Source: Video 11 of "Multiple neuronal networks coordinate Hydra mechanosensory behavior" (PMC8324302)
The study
The authors hold Hydra vulgaris in thin microfluidic chambers (about 110 µm tall), image calcium with or without pressing on the body, and cut away body regions to test what each contributes to contraction.

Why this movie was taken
It shows a footless animal, with about the lower third of the body (peduncle and basal disk) removed 6-12 h before imaging. Endodermal epitheliomuscular cells express the calcium sensor GCaMP7b (green, brighter when calcium rises). The dashed blue square is the measured region (whole frame); the blue trace below is its calcium signal, with a grey vertical bar marking the current time. Playback about 100×; no clock or scale bar.

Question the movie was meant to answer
What does spontaneous calcium and contraction activity look like in an animal without its foot?

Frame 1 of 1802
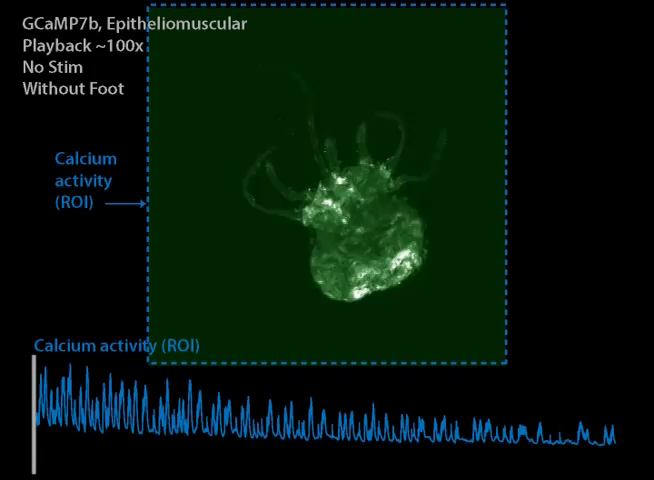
This footless Hydra is a two-layered epithelial tube, now a short sac capped by a head and tentacles. Ectodermal muscle fibres run lengthwise and shorten the body, while endodermal fibres run around it and narrow it. Gap junctions couple the epithelial cells and nerve nets drive them. Other work shows that both layers raise calcium together during contraction bursts, so endodermal GCaMP7b can report contractions even though its own fibres are circular. The experiment asks whether this rhythm survives without the peduncle and basal disk, whose dense nerve net has been linked to contraction pacemaking.

The animal starts with a squat, rounded column and slender, mostly extended tentacles, so the column looks at least partly contracted, though amputation also shortens it. The aboral end has a smooth, closed outline, consistent with a healed wound; a new foot usually needs more than a day. GCaMP7b is brightest in patches at that end and near the tentacle bases. These could be locally active cells, but dense or folded tissue or uneven expression could look the same in one frame. The full trace already shows repeated calcium spikes without a foot. Its falling baseline and peaks may reflect sensor bleaching, while the wider late spacing suggests activity also slows.

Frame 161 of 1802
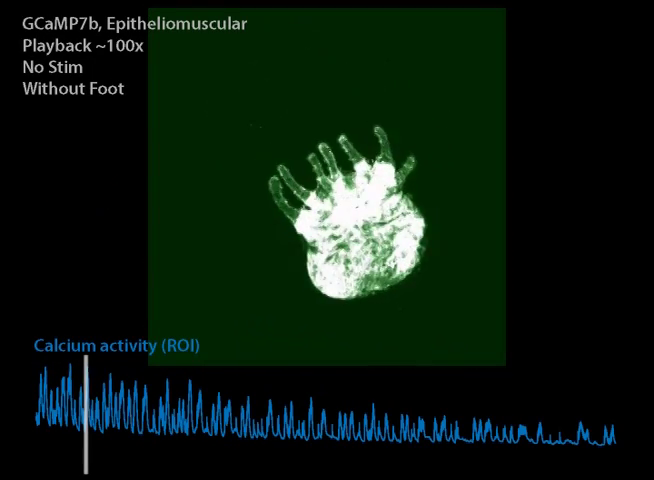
The footless animal repeatedly fires body-wide calcium events and relaxes between them, at least eight times in this stretch, so its remaining tissue can generate this activity without the foot. Endodermal GCaMP7b rises across tentacle bases, column and aboral end, falls close to resting level, then rises again, and the current frame sits at a tall spike. Gap junctions and the remaining nerve nets probably recruit the cells together. A pacemaker near the head is one candidate, but upper and lower column brighten within the same sampled step, so no origin or direction of spread can be seen.

In most events the tentacles shorten and thicken, probably because ectodermal lengthwise fibres contract alongside the endoderm. The link is loose: in the last event before this one the whole column brightened while most tentacles stayed fairly long. The already squat column widens by at most about a tenth, so its brightening reports calcium far more than tissue compaction.

Bright spots near the tentacle bases shift between quiet phases, suggesting local activity. The aboral patch, intense through most of the stretch, shrinks to a few cells in the last quiet phase, which fits fading calcium better than fixed density or expression.

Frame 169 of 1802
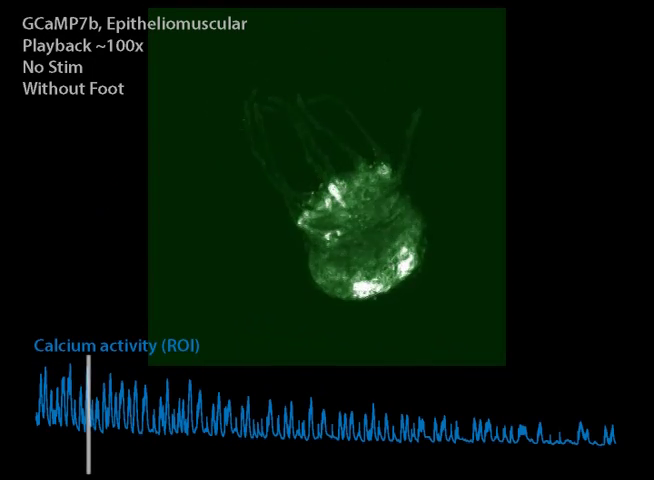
The footless animal ends one contraction event and resets. Calcium drops first and fast across the whole endoderm: GCaMP7b has lost most of its brightness while the tentacles are still only partly extended, and they go on lengthening into thin threads as the last signal fades. The cells are probably pumping calcium back into stores and out across their membranes, so muscle tension ends sooner than the tissue regains its length. Extension may then come from elastic recoil of the mesoglea and from gut fluid refilling the hollow tentacles, since no endodermal calcium rise accompanies it. The column keeps its squat outline.

A few cells near the tentacle bases and two aboral patches stay bright. The aboral patches had shrunk in the quiet phase before this event and are intense again after it, although the rest of the column has reset. That favours lingering or renewed local calcium over fixed density or expression. Tissue sliding as the column relaxes could contribute.

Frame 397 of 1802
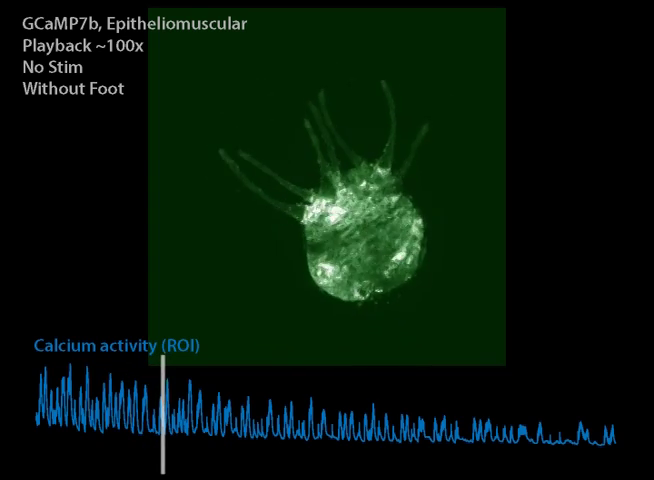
The footless animal is using two scales of activity: body-wide events, about eight of them here, and smaller local ones. In most body-wide events endodermal GCaMP7b saturates across head and column and all tentacles shorten to stubs. The latest one is different: the column lights up strongly, yet the tentacles straighten, splay and shorten only partly, and now calcium is moderately raised again in its wake with the tentacles still splayed. Gap junctions probably recruit the column sheet in both kinds, while tentacle muscle is recruited to differing degrees.

Between them, tentacles on one side shorten while their neighbours stay long. In one episode a shortened tentacle and a cluster at its base are bright; in a later one the short tentacles and the column stay fairly dim. Tentacles can therefore contract without a body-wide event, and the column can fire without full tentacle shortening. Local nerve circuits may drive ectodermal fibres, which this endodermal sensor would miss. Other work describes separate tentacle pulses (PMC8144215).

The main aboral patch nearly disappears, returns, then fades as a patch brightens on the opposite aboral flank. This favours local calcium activity over fixed density or expression, though folding may contribute.

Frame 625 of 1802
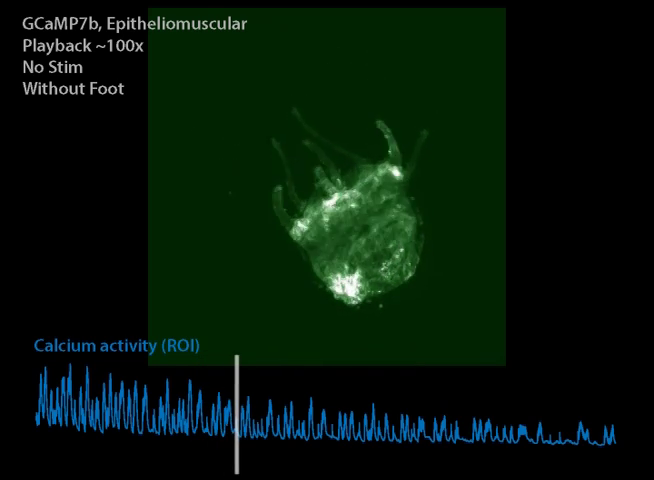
The footless animal fires about seven body-wide events, roughly every 20 to 40 frames, then shifts to local activity. In most events GCaMP7b surges through head and column as all tentacles shorten to stubs, then falls as they lengthen; in two the tentacles stay longer and splayed. After the last one, a single tentacle is short and bright while the column is near its dimmest. Now that signal has dimmed, while a tentacle across the head is shortened and bright. Endodermal cells can therefore join a single-tentacle contraction without recruiting the body. Other work finds no nerve cells in tentacle endoderm (PMC10942621), so local ectodermal nerve circuits probably excite it indirectly, and gap-junction spread stays limited.

A strong patch has now lit up at the aboral end, although the column is between events. Its return after dimmer phases supports local calcium activity, while speckles on the opposite flank stay in place and may partly mark tissue structure or expression.

The column now tapers aborally, partly because the head end has become broader. Circular endodermal fibres may also be narrowing the tip, but the taper began before this patch brightened, so the patch alone cannot explain it; turning or ectodermal pull could contribute.

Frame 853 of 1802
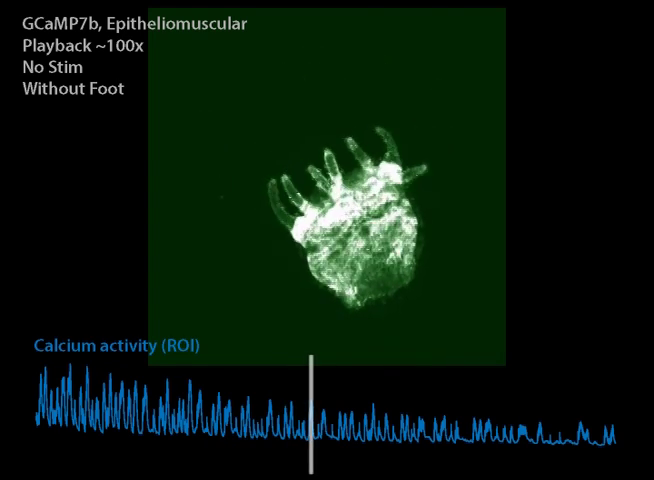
The footless animal alternates between local tentacle activity and about six strong column-wide events, with a seventh rising now, and the strong events are weighted toward the head. The aboral patch fades, returns smaller, then fades again. At the peaks GCaMP7b is brightest around the tentacle bases and upper column, while part of the aboral flank responds much less than it did early on. In quieter phases aboral speckles can outshine the upper column, so fixed expression alone does not explain this head bias. Stronger nerve drive near the head is a possible cause, but upper and lower column rise too nearly together to show where each event starts.

In some events all tentacles shorten to stubs, as now. In others they straighten and splay, shorten only partly, and lengthen again as the column dims without ever reaching stub length. These events therefore recruit tentacle muscle differently; the long tentacles were not simply caught before shortening.

The head end broadens at the peaks and is narrower in quiet phases. This suggests that ectodermal lengthwise fibres dominate over endodermal circular squeezing. The flank speckles also change strength and pattern, weakening the earlier idea that they mark fixed structure.

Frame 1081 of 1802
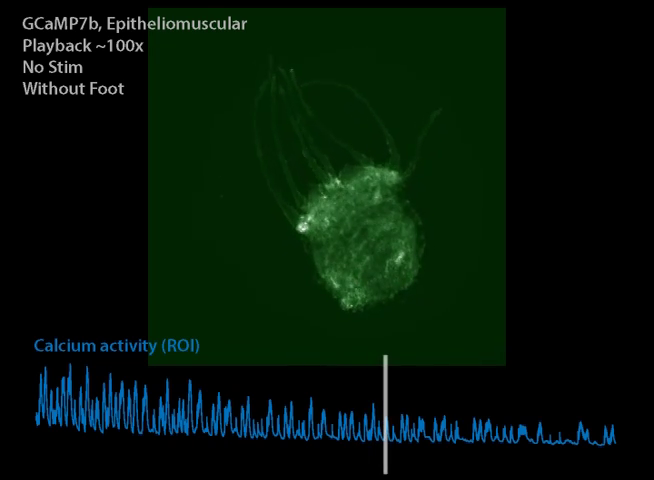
The footless animal resets from the strong event and then alternates local activity with six more strong column events, some only 16 to 24 frames apart. In several of these the tentacles splay and stay fairly long while the column saturates; in others they all shorten. A change becomes clear: endodermal cells of the aboral flank barely respond, so roughly a quarter of the lower column now stays near its resting GCaMP7b level while the tissue headward of it fires. Drive from the head may be failing there, or the tissue near the healed end may be less coupled or less excitable.

Between events, different tentacles contract in turn. Clusters at the tentacle bases glow while the tentacles stay long; two neighbouring tentacles become short and bright while the column is dim; one brightens along its length while still fairly long, so endodermal calcium may rise before shortening. Local nerve circuits probably select individual tentacles or small groups, and weak coupling through the bases may keep excitation from spreading.

Now all tentacles are thin threads, with calcium raised only at a tentacle base and in small flank and aboral patches. The column stays squat even so. Another footless animal in this study lengthens clearly between events, so loss of the foot alone does not fix this shape; lasting tone or tight confinement may hold it.

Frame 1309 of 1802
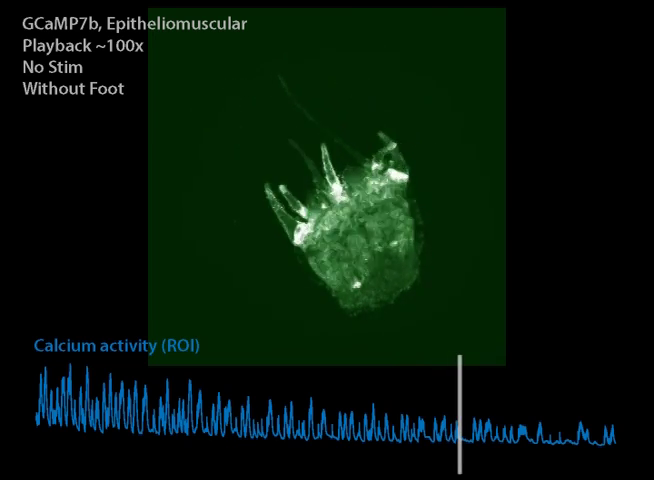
The footless animal keeps firing: it recruits head and upper column in about six strong events, mostly in pairs with pauses between, then gives a weaker, lopsided one and drops to local tentacle activity. In the strong events GCaMP7b saturates around the tentacle bases and upper column and leaves nearly the same aboral flank dim. This repeatability strengthens the head bias noted earlier. Stronger nerve drive near the head, or weaker excitability or coupling toward the healed end, could produce it; lower sensor expression there may add to it. In several events the tentacles splayed and stayed long, while in others all shortened, and once all shortened and brightened together with the column hardly active, so column and tentacles can be recruited separately.

The last event was strongest at the tentacle bases on one side and only moderate in the column, with the tentacles still long. Now the column has lost most of that signal, yet several tentacles on both sides of the head are short and bright while a dim one stretches out as a thread. These tentacles shortened after the column's calcium had begun to fall, so they may be driven separately or respond late. A tiny spot far down the column also stays bright, perhaps a few locally active cells.

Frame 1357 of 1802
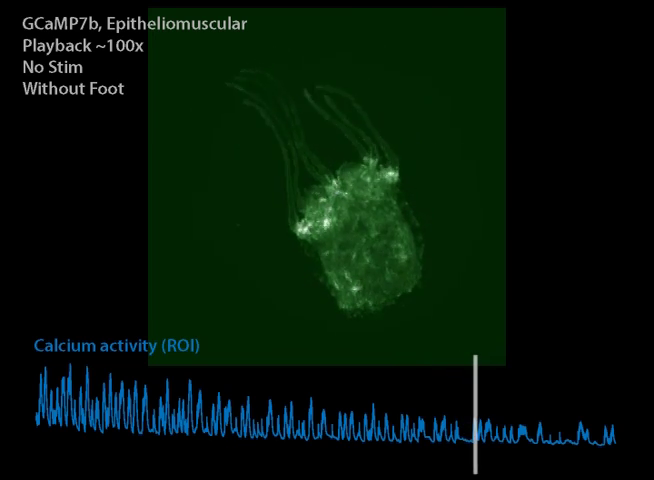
The footless animal passes through a pause between spike clusters. Its body-wide drive stays quiet while local circuits keep working. All tentacles first re-extend, then one shortens and brightens modestly in GCaMP7b. Later two neighbours become short and very bright while others stay long, and all are threads again by the end. These contractions start from extended tentacles while the trace is nearly flat, so they are new local events rather than slow recovery. Local nerve circuits probably drive them, and excitation fails to spread into the column.

Endodermal cells at the tentacle bases and in scattered column spots also brighten and fade. The aboral spot strengthens, almost disappears, then returns weakly, again favouring local calcium changes.

The column narrows below the head with little lengthening, perhaps through circular endodermal tone or relaxing ectodermal fibres. At rest the aboral flank is about 70% as bright as the mid column, far closer than at event peaks. Lower sensor expression there can therefore explain only a small part of the head bias. The next spike is due on the trace, but the column has not lit up.

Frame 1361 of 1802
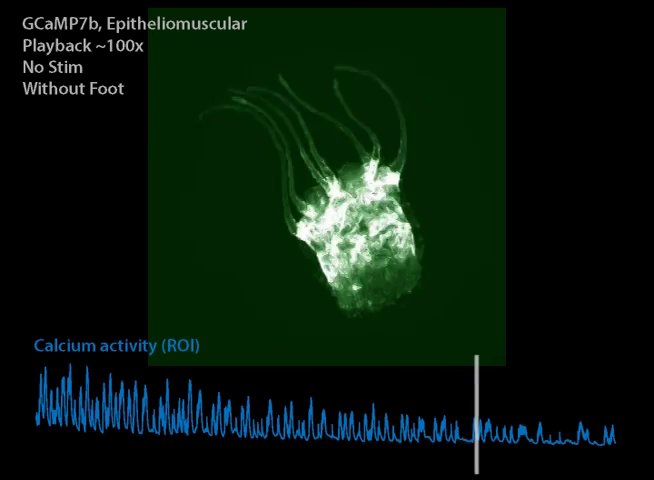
The footless animal ends its pause with an abrupt strong event. Endodermal cells at the tentacle bases and in roughly the upper two-thirds of the column raise calcium almost together, and GCaMP7b there goes from dim to near-saturated, about fourfold, too fast to show where it started. Nerve drive plus gap-junction spread probably recruits them.

The tentacles remain long, dim threads and the column has hardly shortened, so calcium leads any visible contraction here. Tentacle muscle may also be recruited separately, as in earlier column events with long, splayed tentacles.

Recruitment stops at a fairly sharp edge that lies across the body, roughly parallel to the tentacle ring: the aboral third stays near its resting level, as does the mouth cone between the tentacles. A transverse edge fits a signal that travels down from the head and then fails, or a ring of tissue above the healed end with poor coupling or excitability, better than a smooth gradient of drive. In other work, excitation in the body's motor circuit travels from head to foot (PMC8144215). The aboral spot stays bright near the dim zone, so those locally active cells do not ignite their neighbours.

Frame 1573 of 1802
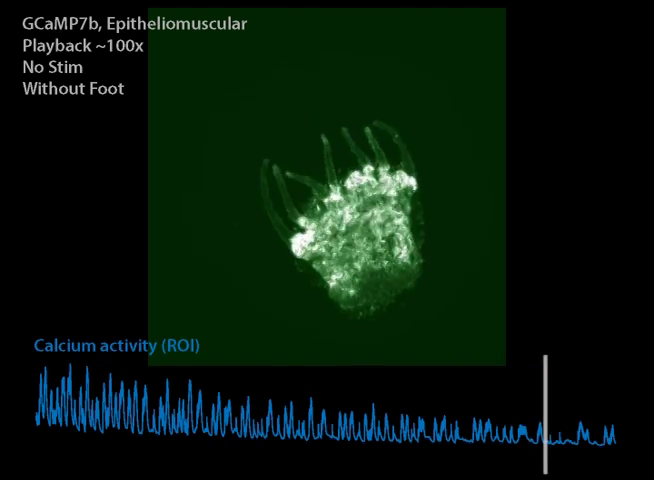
The footless animal completes its cluster with two more strong column events, works locally through a long pause, then recruits the head in two different patterns. Between and after the strong events the tentacles re-extend, and through the pause one or a few shorten and brighten among long neighbours while a base cluster on one side glows. Next comes a lopsided event: GCaMP7b nearly saturates around the tentacle bases on that side, where two tentacles shorten, and weakens across the column while tentacles opposite stay long. Soon afterwards a broader event lights bases on both sides and the upper column, with more tentacles shortening. Nerve drive that starts on one side, with limited gap-junction spread, could explain the sequence, and not every trace spike need be body-wide.

After a quiet phase with thread-like tentacles, the animal is now just past another strong event. Calcium remains high at tentacle bases on both sides and through the upper column, while all tentacles are shortened but already dim, probably because tension outlasts calcium there.

The same aboral flank stays dim in all these events, behind an edge lying across the body. This recurrence suggests a lasting local block, perhaps from wound-altered coupling or sparse innervation, while a neighbouring patch fluctuates independently.

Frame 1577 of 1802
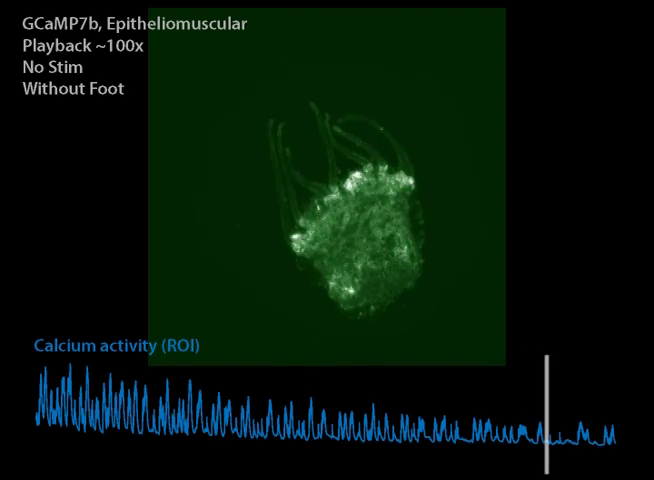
The footless animal switches off its head-weighted event and relaxes. Endodermal cells across the upper column lose most of their GCaMP7b signal almost together, and most of the drop is over early in this short interval. This fits coordinated calcium clearance after the drive stops, probably by pumping into stores and out of the cells. Tentacle bases also dim but stay brightest, perhaps because they were most strongly excited or clear calcium more slowly; thick, folded tissue may add to it.

Most tentacles lengthen into thin, dim threads as calcium falls, supporting the earlier reading that tension outlasted calcium there. Recoil and refilling with gut fluid could restore their length, while the squat column barely changes.

The dim aboral flank shows no late rise as its neighbours fade, so its recruitment seems to have failed rather than been delayed. The edge across the lower column softens mainly because the active side dims. A small spot beside it stays bright, consistent with separate local activity or slower clearance.

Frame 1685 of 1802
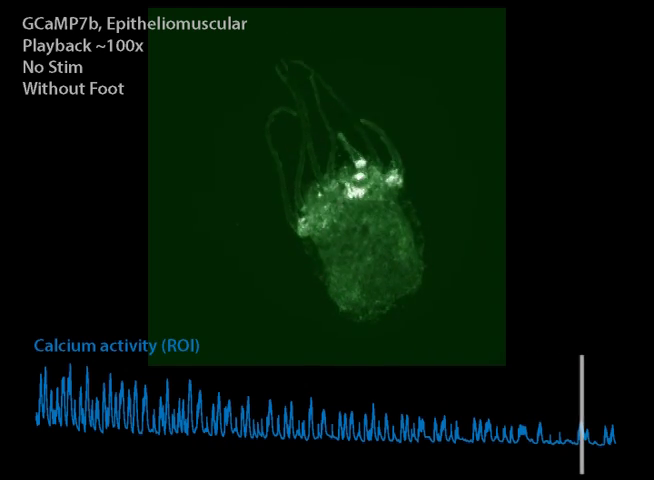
The footless animal spends this pause in local activity: its head repeatedly excites different tentacles while the column stays quiet. One to three tentacles are short in each sampled phase, first on both sides of the head and later in changing combinations, and their neighbours remain thin threads. Local nerve circuits probably choose the tentacles, with little gap-junction spread into the column.

Midway, endodermal GCaMP7b nearly saturates in a central patch at the tentacle bases and along the adjoining rim, yet the tentacles there stay long. Base cells can therefore be strongly active without tentacle shortening; this might be priming or separate local excitation. Most tentacles are long again now, with a few intense clusters left near the bases.

The aboral patch fades, returns and nearly vanishes, again favouring local calcium changes. The column dims and narrows slightly, consistent with relaxation plus circular tone. The marker overlaps a spike, but the column has not lit up, so the event is probably imminent and the marker slightly ahead.

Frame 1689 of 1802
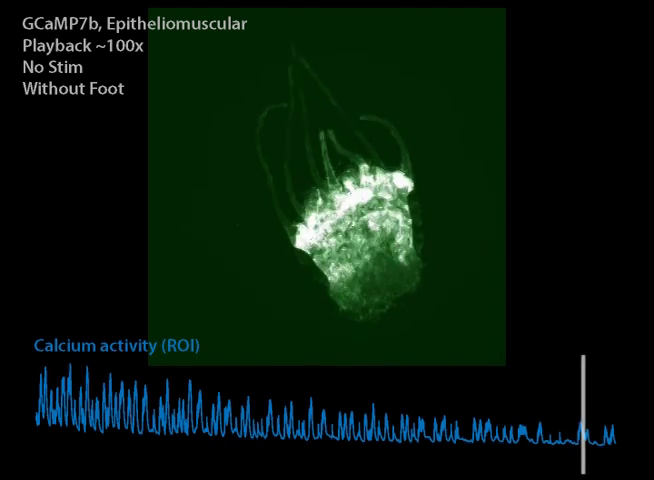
The footless animal ends its pause with the expected strong event. Endodermal cells around the tentacle bases and across most of the upper column raise calcium almost together: GCaMP7b nearly saturates early in this short interval and then stays high. The base clusters that were active just beforehand now lie within the most strongly excited ring. They may have helped ignite the event, but similar clusters glowed earlier without spread, so shared nerve drive plus gap-junction coupling remains plausible.

Most tentacles are still long, dim threads and the column has hardly shortened, while the head end widens slightly. As in the last abrupt event, calcium leads visible contraction.

The aboral flank again fails to join, but the edge is uneven: active tissue runs well down both margins around a dim wedge. Distance from the head alone therefore does not explain the block; patchy coupling, excitability or innervation near the healed end fits better.

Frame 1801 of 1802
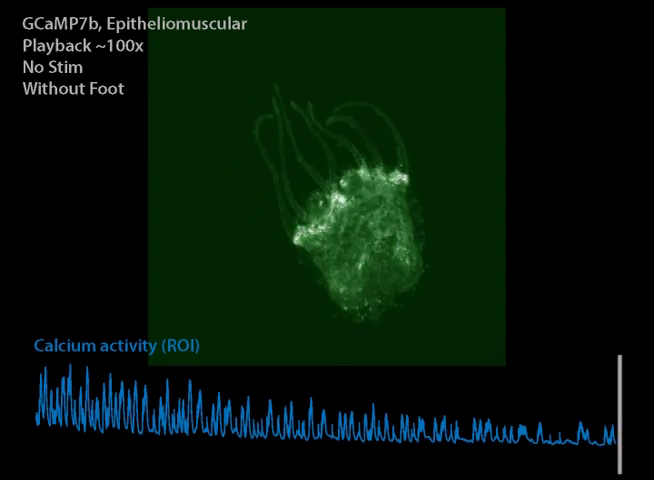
The footless animal draws out its strong event, contracts many tentacles together while its column rests, then fires a last pair of column events. First the tentacles shorten as the event peaks; GCaMP7b falls, rises again partway with the tentacles shortened, then fades through the column and more slowly at the tentacle bases. Later most tentacles become short on both sides of the head, several brightly lit, although the column is near its dimmest. Local nerve circuits can therefore probably recruit even a large tentacle group without igniting the body, perhaps through ectodermal fibres this sensor misses.

The tentacles re-extend into threads before the column fires strongly again with tentacles splayed and only partly shortened; a moderate head-weighted event with shorter tentacles follows. Now that event is fading: bases and upper column are still moderately raised while the tentacles lengthen.

The aboral wedge stays behind in each event. Between events it is about two-thirds as bright as the mid column, a far smaller difference than at the peaks, so failed recruitment matters more than low expression. Spontaneous events persist to the end without a foot, but they come less often; bleaching could lower the trace's peaks, though not widen their spacing.

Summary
Hydra's endodermal epitheliomuscular cells form a gap-junction-coupled sheet, driven by nerve nets and probably paired with ectodermal fibres that shorten the body. Without its foot, this animal repeatedly raised endodermal calcium, relaxed and fired again: about 50 strong column events in all. Frames last roughly 3 s each, if this recording is timed like its stimulated sibling.

Early events (to about frame 161) lit head, column and aboral end nearly together, every 20 to 30 frames (about a minute or more), with no visible direction of spread. By 853 they were weighted toward the head, and from about 945 a block of aboral tissue repeatedly failed to join. Strong events came in two forms: all tentacles shortened to stubs (161, 409, 853), or they splayed and stayed fairly long (389, 777, 945, 1773). Calcium could rise before tentacles shortened (1361, 1689) and fell before they re-extended (169, 1573–1577). Between events, single tentacles or groups shortened while the column stayed quiet (617–625, 1309–1357, 1577–1685). The column stayed squat, with modest widening at peaks, so its contraction is hard to judge. Pauses lengthened late, the longest from 1573 to 1685.

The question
The movie answers partly. The foot is not required for repeated column-wide calcium events, which the remaining tissue can generate. It also shows separate local tentacle activity. The file swap is confirmed: the file named Video 10 carries the valve, the stimulus trace and the "Stim" label, so this is the spontaneous recording.

An intact unstimulated animal (Video 4) gave a similar number of events (60 each by one rule) and the same falling trace and late slowing. The slowing is therefore not specific to foot loss. Earlier work found fewer contraction bursts after peduncle removal (PMC3882753); one animal of each kind cannot test that. Whole-frame spikes mix column and one-sided head events (1501), and image brightness does not fade as the trace does, so neither gives a clean count or strength of contraction. "Spontaneous" also has a limit: blue excitation light can itself excite neurons near the tentacle bases and trigger contraction (PMC8144215).

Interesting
1. Aboral tissue progressively drops out of strong events. The poorly responding share of the lower column grows from about 11% to 29%, behind an edge roughly parallel to the tentacle ring, though bright early patches make the starting value less certain. The stimulated footless animal does the same, while the intact animal's aboral end joins and is often brightest. Head-to-foot nerve drive (PMC8144215) may fail near the cut, or wounding may alter coupling or innervation. I am confident of the pattern, unsure of the cause. Test it with dye transfer across the edge, nerve imaging, sham cuts and imaging through regeneration.

2. A small aboral patch flares and fades independently (shrunken at 153, strong at 625, faint by 1685). It may be wound or regeneration signalling, or local contraction; folding may contribute. I am moderately sure that calcium changes. Test it with a calcium-insensitive reference fluorophore.

3. Column and tentacles are recruited separately in both directions: tentacles contract while the column rests, and the column saturates while tentacles stay long. Tentacle endoderm lacks nerve cells (PMC10942621), so ectodermal circuits probably reach it indirectly, with the bases gating spread. I am confident of the separation, less so of gating. Test it with simultaneous neuronal and two-layer calcium imaging, and by ablating base cells.

